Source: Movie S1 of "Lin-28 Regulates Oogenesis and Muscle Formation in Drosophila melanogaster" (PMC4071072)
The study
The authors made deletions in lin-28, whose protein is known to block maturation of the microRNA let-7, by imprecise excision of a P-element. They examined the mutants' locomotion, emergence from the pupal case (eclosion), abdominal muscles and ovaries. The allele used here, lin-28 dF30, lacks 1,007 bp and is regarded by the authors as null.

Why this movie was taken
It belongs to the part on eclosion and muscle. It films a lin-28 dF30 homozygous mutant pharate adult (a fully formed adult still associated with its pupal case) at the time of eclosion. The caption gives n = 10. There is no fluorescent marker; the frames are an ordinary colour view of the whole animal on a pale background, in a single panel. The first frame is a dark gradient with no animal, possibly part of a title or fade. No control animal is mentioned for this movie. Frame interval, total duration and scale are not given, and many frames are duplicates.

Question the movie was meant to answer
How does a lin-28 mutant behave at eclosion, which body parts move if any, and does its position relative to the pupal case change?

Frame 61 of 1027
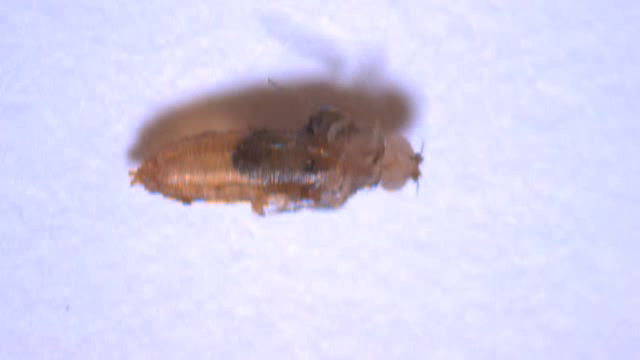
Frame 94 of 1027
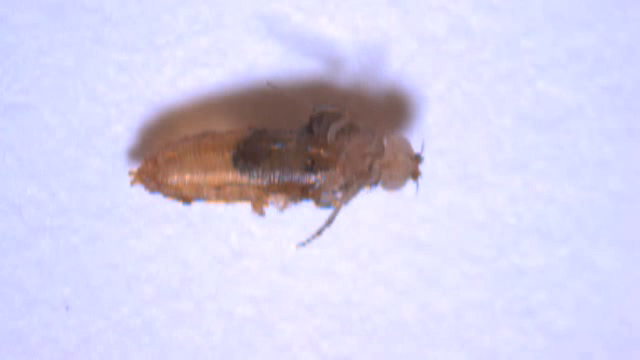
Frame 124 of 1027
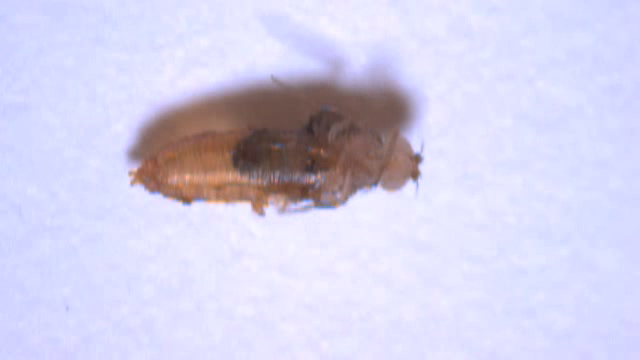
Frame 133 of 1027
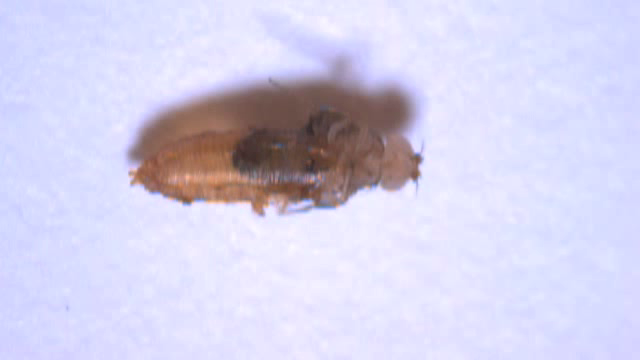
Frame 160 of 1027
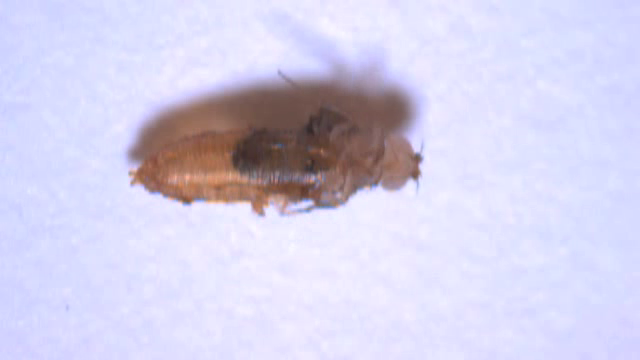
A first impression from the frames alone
Repeated leg drive with no visible abdominal thrust and no advance from the case. Seen: at least two limbs cycle repeatedly, while the posterior end of the case, the dark wing patch inside it and the thorax keep the same relative positions to the end. Known: emergence normally depends on abdominal waves, partly from temporary larval-derived muscles. Inference: leg output and eclosion thrust are dissociated in this lin-28 null. Weak or mistimed abdominal muscle, a missing abdominal command, hidden weak contractions and adhesion all remain possible.

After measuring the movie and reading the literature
Stuck fly moves its legs but stays put
One filmed fly lacking lin-28 waves its legs and moves its head for part of the film but does not advance out of its pupal case, which is what the authors already say; they propose missing abdominal emergence muscles as the reason, and the film cannot test that.

The tests that would settle the interpretation cannot be run here: there is no control film, the abdominal wall cannot be seen through the case, and this animal's muscles were not stained. What follows concerns one animal (1 of 1 filmed in a case); n = 10 is the authors' count.

To leave its case a fly pushes with rhythmic abdominal waves, helped by temporary muscles, the DIOMs, that are lost within hours of emergence. The film shows a lin-28 null pharate adult with its head, forebody and some legs exposed. The first reader saw legs working without thrust or progress, and inferred that leg output and thrust are dissociated.

The lack of progress is real. Case and wing-patch edge stay within about 0.2 px, with a tracker that recovers 0.25 px shifts and sees the head and forebody move. At 24 forebody steps the wing patch follows by 0.008 px, not clearly above chance. One result points the other way: slow wing-patch position correlates with head position (r = 0.57), but the case itself does so too (up to 0.48), and all are below 0.2 px.

The leg account needs correcting. The lower leg extends ten times between frames 73 and 271, then holds a pose; foreleg activity dwindles and nearly ends after frame 600. 'To the end' fits the stillness, not the cycling. 'Drive' is too strong: no purchase is evident. An absent push, a hidden push and a glued animal would look alike.

S2 is by its caption the same animal after extraction, with three working legs and slow movement. I see it turn and shift by a little over a body length on a stable background. Late stillness in S1 was therefore probably not death, and leg control may not be spared.

The paper already reports the finding: the S1 caption says legs, head and proboscis move but the animal cannot exit, and the text offers DIOM loss as a possible cause. Fig. 3F shows that loss. Half of mutants fail or emerge weak; the Fig. 2C legend and bars disagree about which class is 41%.

Comparable failures are published: caz mutants fail to eclose for neuronal reasons, and flies without brain eclosion hormone show sporadic contractions without rhythmic peristalsis.

My reading: muscle loss leads (about 60%), inferred rather than shown for this animal. A command defect, general weakness and adhesion remain open. Only the fading leg activity goes beyond the paper, from one animal without time scale or control.

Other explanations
1. Missing, sporadic or mistimed eclosion program (about 15%). For: flies lacking brain eclosion hormone open the operculum, then fail or stop partway, with sporadic abdominal contractions and no rhythmic peristalsis (PMC7225733). Against: no hormonal or neural evidence in lin-28, while muscle loss is shown.
2. General neuromuscular weakness alone (about 15%). For: slow S2 movement and locomotor defects. Against: large early leg strokes.
3. Adhesion, drying or preparation geometry (about 10%). For: legs swing without evident purchase; how the animal was prepared was not stated in the passages read. Against: in separate counts 100% of w1118 eclosed normally and half of mutants did not.
4. Hidden contractions are compatible with all of these. The tracker follows the case and wing patch, so an abdomen contracting behind them would be missed.
5. Artefact: rejected for the stillness (head and legs move in the same frames).
6. Death explaining late stillness: unlikely, since the same animal moves in S2, filmed after extraction by its caption.

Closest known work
Nearest: PMC4071072 (opened; source): same observation, and a muscle explanation. Left as new: only that limb activity fades within this one film. PMC5390904 (opened at passages): caz/FUS mutant pharate adults try and fail to eclose, attributed to motor incapability, and are uncoordinated when dissected out; similar behaviour, but rescued in neurons. PMC7225733 (opened at passages): loss of brain eclosion hormone, opercula open or partial emergence, sporadic abdominal contractions without rhythmic peristalsis; a hormonal cause with abdominal activity actually observed. PMC4979967 and PMC10671814 (opened at passages): no match. The let-7 DIOM work (ref. 23) is known here only through the source paper.

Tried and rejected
Slow slip from the case: changes 0.1 px or less, similar in case and wing-patch edge. Push locked to forebody steps: 0.008 px at most over 24 steps. Head step near frame 200 as an advance: rejected on size. Abdominal rhythm in frame-difference energy: mostly codec refresh, and blind to an abdomen sliding inside an unmoved case. S2 abdomen: the twelve frames viewed show bending and turning but no obvious wave, which is no test of eclosion behaviour; outline length (sd 2.7 of 157 px) includes shadow. S2 background is stable within 0.15 px, so the fly's shift is not stage drift. First registration script failed on a library option, replaced by a check.

